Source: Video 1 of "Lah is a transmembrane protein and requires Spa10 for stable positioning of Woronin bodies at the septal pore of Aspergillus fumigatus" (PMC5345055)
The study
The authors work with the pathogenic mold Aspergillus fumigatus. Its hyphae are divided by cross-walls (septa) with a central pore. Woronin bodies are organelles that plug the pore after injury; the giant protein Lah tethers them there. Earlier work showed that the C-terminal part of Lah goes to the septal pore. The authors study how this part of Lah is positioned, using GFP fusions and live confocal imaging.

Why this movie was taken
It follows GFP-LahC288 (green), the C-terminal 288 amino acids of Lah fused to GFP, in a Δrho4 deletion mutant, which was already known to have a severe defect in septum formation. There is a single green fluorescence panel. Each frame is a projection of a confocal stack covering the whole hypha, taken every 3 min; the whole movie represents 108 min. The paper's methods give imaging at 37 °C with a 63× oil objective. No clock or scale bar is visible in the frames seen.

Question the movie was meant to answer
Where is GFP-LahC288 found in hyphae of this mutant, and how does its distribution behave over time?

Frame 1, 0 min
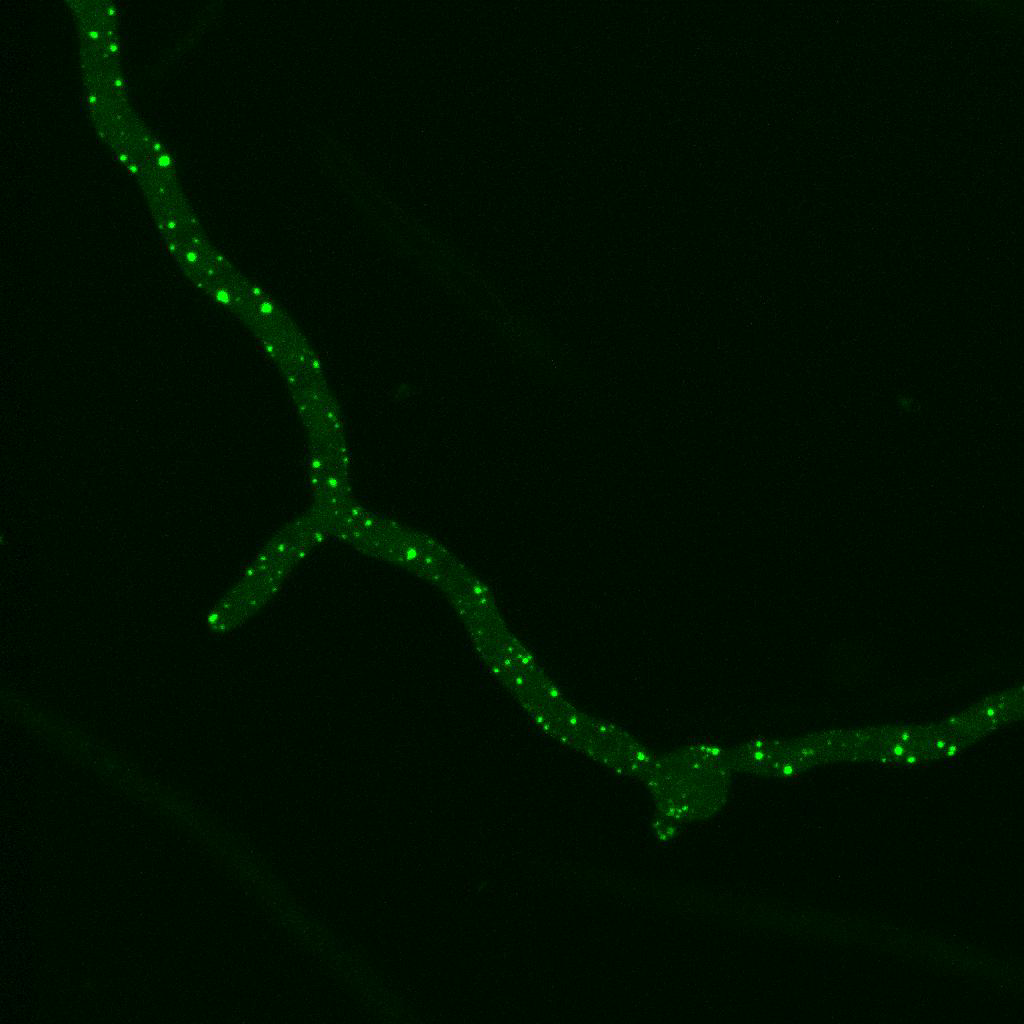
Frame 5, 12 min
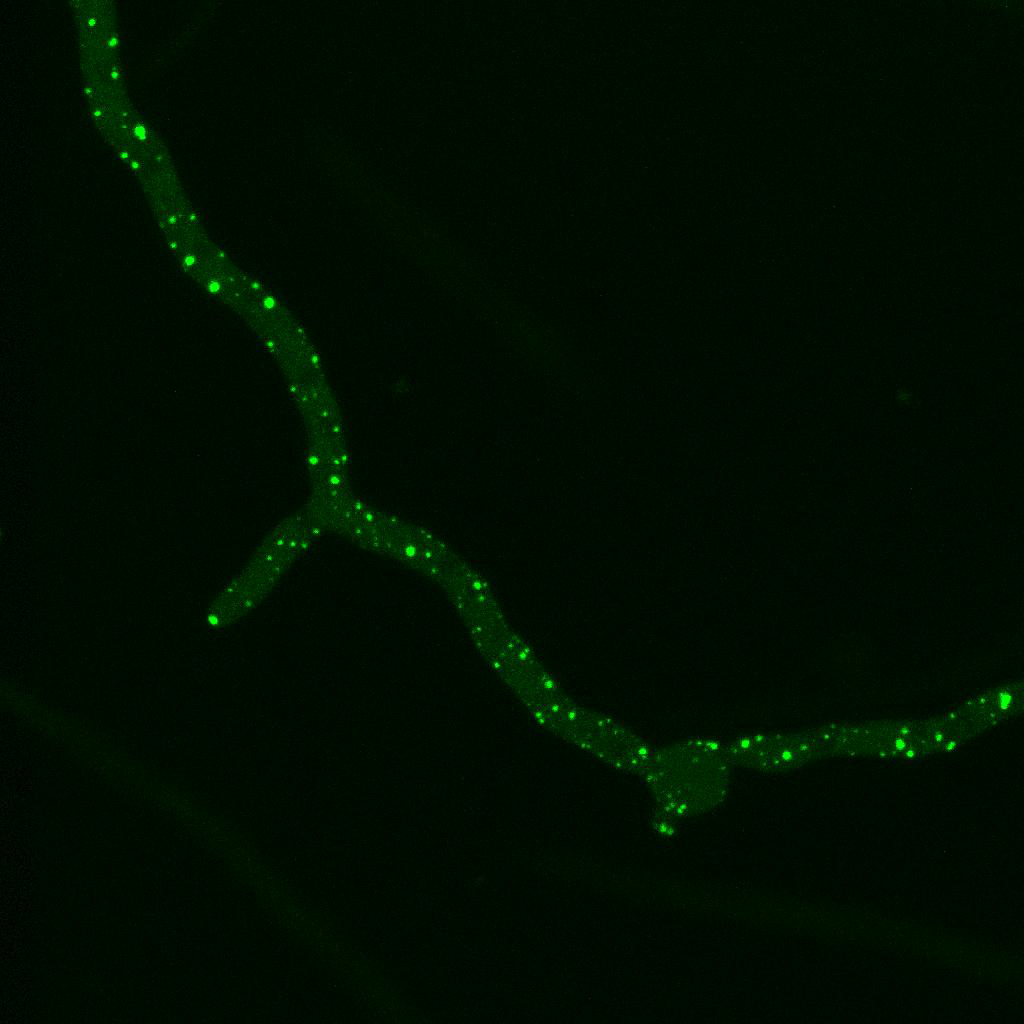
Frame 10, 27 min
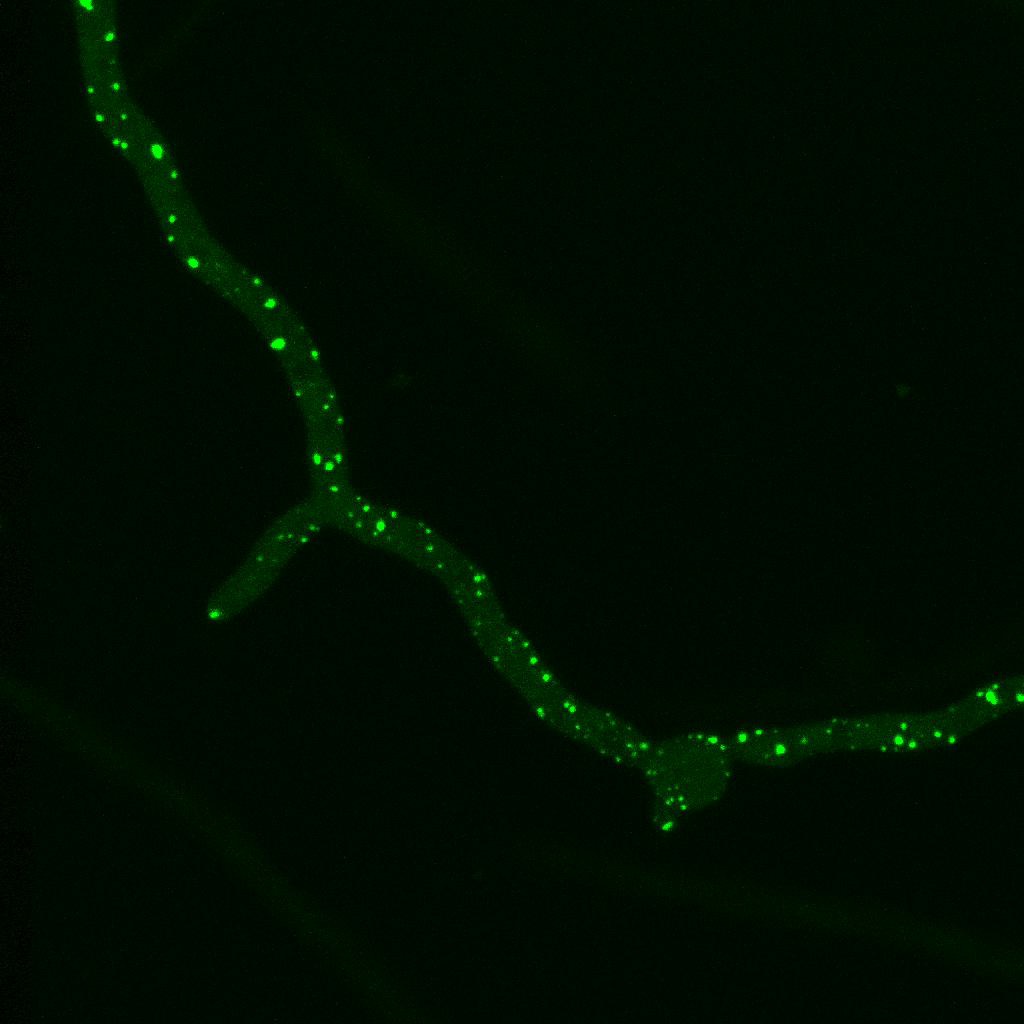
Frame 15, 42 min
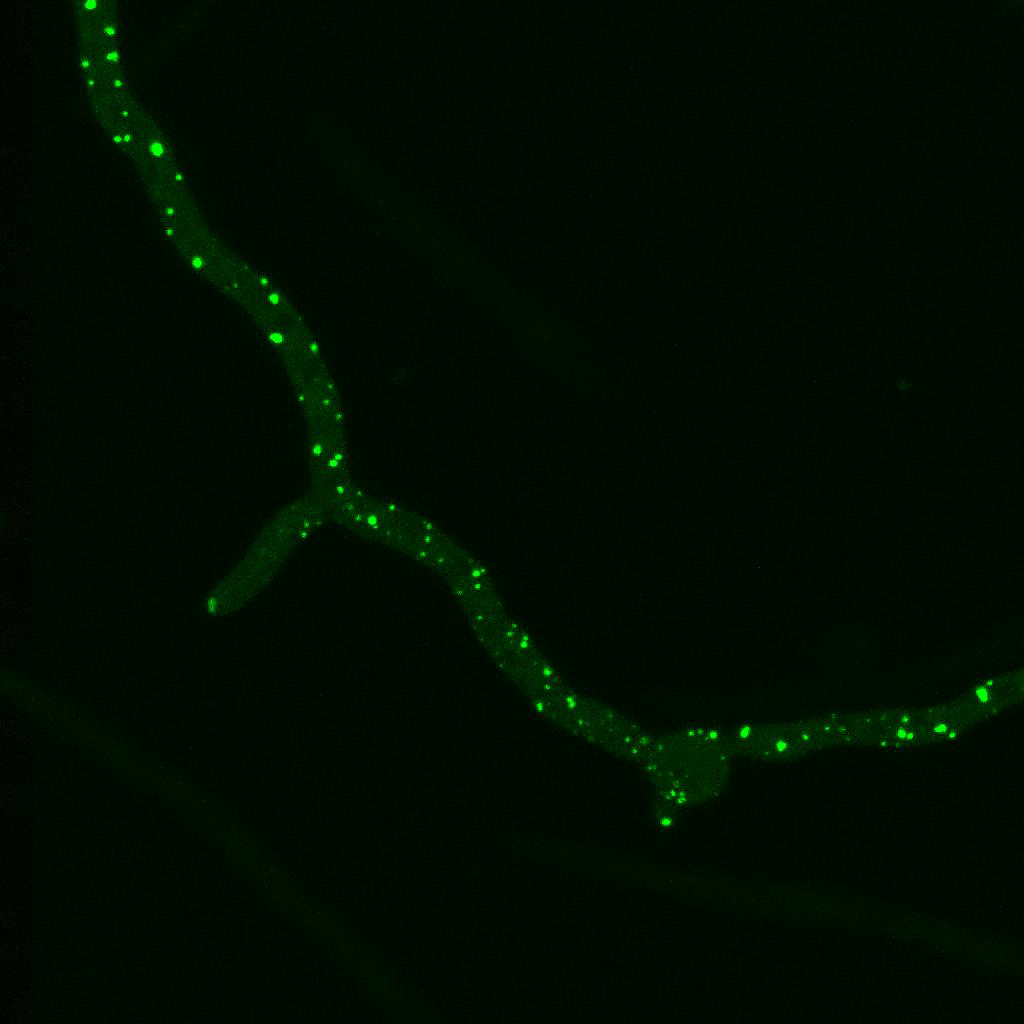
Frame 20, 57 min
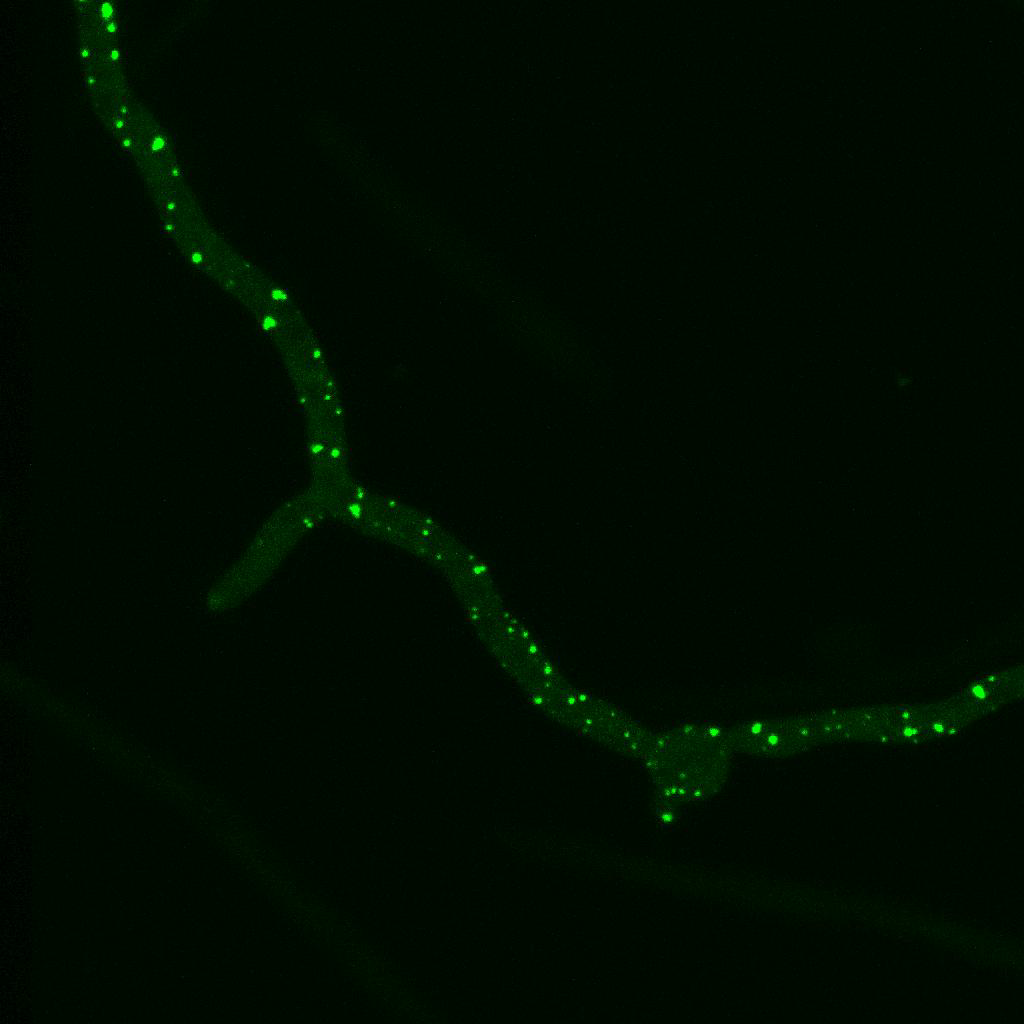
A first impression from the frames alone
LahC288 puncta coarsen into fewer, larger bodies by contact when septa are missing. Many small puncta at the start become fewer, larger ones. Individual joining events are seen: absorption of a small punctum by about 27 min, gain of a traveller by about 33 min, and joining of the large pair beyond the spore by 93 min. The notes count about 125 puncta falling to about 70, after allowing for roughly one third loss of diffuse signal. The background gives the pore as the usual destination. Inference: without that sink, this part of Lah may self-associate into sticky assemblies or condensates, a property that could help it build a tether at the pore. Bleaching below detection could exaggerate the fall in number.

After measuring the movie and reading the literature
Misplaced septum-protein spots become fewer and brighter
In the one filmed germling of a mould mutant that builds few or no cross-walls, spots of a protein fragment that normally marks the cross-wall pore fell by about half in 108 minutes and became brighter on average; a few were seen to join and others to fade, but the cause is untested.

What is missing comes first: this is one germling, with no second movie, no fixed or low-light control, no raw stacks and no septate control over the same time. The test of contact as the main cause came out weak.

The C-terminal part of Lah normally marks the septal pore. In this Δrho4 germling it sits in many spots, and these do become fewer and brighter. Diffuse signal bleaches to 0.66 and an out-of-focus neighbour to 0.64. Dimming frame 1 by that factor would leave 107 of 128 detected spots; frame 37 has 61. With bleach-scaled thresholds the count is 120 to 63. Corrected mean intensity more than doubles, spots above 12,000 units go from 9 to 19, and the corrected total is 605k at the start and 703k at the end. Spot width does not change, so general defocus is unlikely.

Four contacts were judged by eye and one arrival was inferred. Signal is roughly kept in two joins, one heavily saturated; at another it falls by about a fifth. Three of five contacting groups stay lobed and two become compact. Of 117 automatic track endings, 38 lie near a neighbour, but about 24 would by chance, and births are enriched just as much. Some bodies instead fade: one large body falls to about a third of its amplitude in 18 min, and the side branch loses two thirds of its corrected signal, perhaps partly by export. So "by contact" holds for a few events and is not shown for the overall fall. Small persisting spots grew faster than large ones, opposite to simple ripening, though that test is biased.

Self-association of LahC288 is untested. The fragment lacks the coiled coil suggested to link Lah proteins, and the authors propose recruitment by an unknown early-septation complex, which could itself cluster. Spots near the outline fall 50 to 11, deeper ones 89 to 62, so vesicle uptake is also open. The stationary branch tip leaves room for light stress. That a missing pore causes the change is inference only.

The paper calls the spots stable with limited motility and shows an early still of this germling; the passages read give no count or joining. The nearest outside result opened is fission-yeast Cdc15 cortical condensates that fuse and divide. What is left as new is measured coarsening of Lah spots in one hyphal cell: a new case of a known kind, cause unknown. FRAP, 3D tracking in many germlings, and co-imaging with endosome and early septation markers would decide.

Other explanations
1. Bleaching alone. For: about a third of the fixed-threshold fall. Against: dimmed frame 1 gives 107, observed 61; corrected bright spots increase. 0.05 as sole cause.
2. Focus or z-range loss. For: there is drift, edge spots are lost most, some fading bodies broaden, raw stacks are unavailable. Against: stable spot width, corrected total not falling. Sole cause 0.07; contributing 0.25.
3. Clustering of the early-septation complexes the authors propose, with LahC as passenger. For: early LahC recruitment, absence of Spa10 from the spots, loss of targeting without the membrane span or with the extracellular part alone, no coiled coil in the fragment. Against: no early septation marker was imaged in the spots. 0.35.
4. Internalised vesicles that cluster or fuse. For: membrane span; preferential loss of edge spots; one apparent 50 px move in 3 min. Against: the one xz section puts a spot at the lateral membrane; projected depth does not separate top or bottom membrane from interior. 0.3.
5. Bridging by Woronin bodies through native Lah (inferred present). For: the text notes Woronin-body clusters in the spa10 mutant; touching bodies are visible in Fig. S4. Against: the fragment lacks the Lah N-terminal part. 0.1.
6. Light stress or growth arrest. For: tip stationary, about one third bleached. Against: no direct evidence of damage; no low-light control. Contributing 0.35.

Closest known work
Nearest for the observation: PMC5345055 (source, opened): same movie; reports the spots and limited motility. Left as new: halving, brightening, and joining or fading in this one germling.
Nearest for the kind of behaviour: PMC9904764 (opened, passages): fission-yeast Cdc15 phosphomutants form cortical condensates with apparent fusion and fission that recruit ring components. Same: a septation-associated protein in mobile cortical bodies that join. Differs: organism, protein, and it has in vitro condensation evidence that is absent here.
PMC3281053 (opened, passages): A. nidulans MyoB strings coalesce, sometimes disperse, and form septal rings; normal septation.
PMC2690989 (opened, passages): Neurospora LAH-1 C-terminal tag enriched between Woronin body and cortex; no joining in the passages read.
PMC10023807 (opened, passages): disordered septal-pore proteins in A. oryzae; cites Lai 2012 on aggregating Neurospora SPA proteins, which I could not find open.
PMC7275032 (opened, one passage): LAH-2 as a Spitzenkörper scaffold; no coarsening there.
Ten searches showed no report of Lah spot coarsening in titles or openings.

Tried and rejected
Bleaching as sole cause: rejected by dimmed-frame count, supported by the neighbour-hypha control. Focus as sole cause: not supported by spot width, but not fully excluded. Automatic merges as proof of contact-driven loss: rejected, since chance and births explain most. Ripening by size: opposite sign, biased test. Track survival (13 of 64 small and 13 of 36 large first-frame spots reach frame 36) not used, because the tracker loses fast movers. Gaussian fits at the branch tip did not converge. First counting run returned nothing. Tight box at (312,258) lost the moving body and was replaced. Clipped box right of the spore not used for conservation.

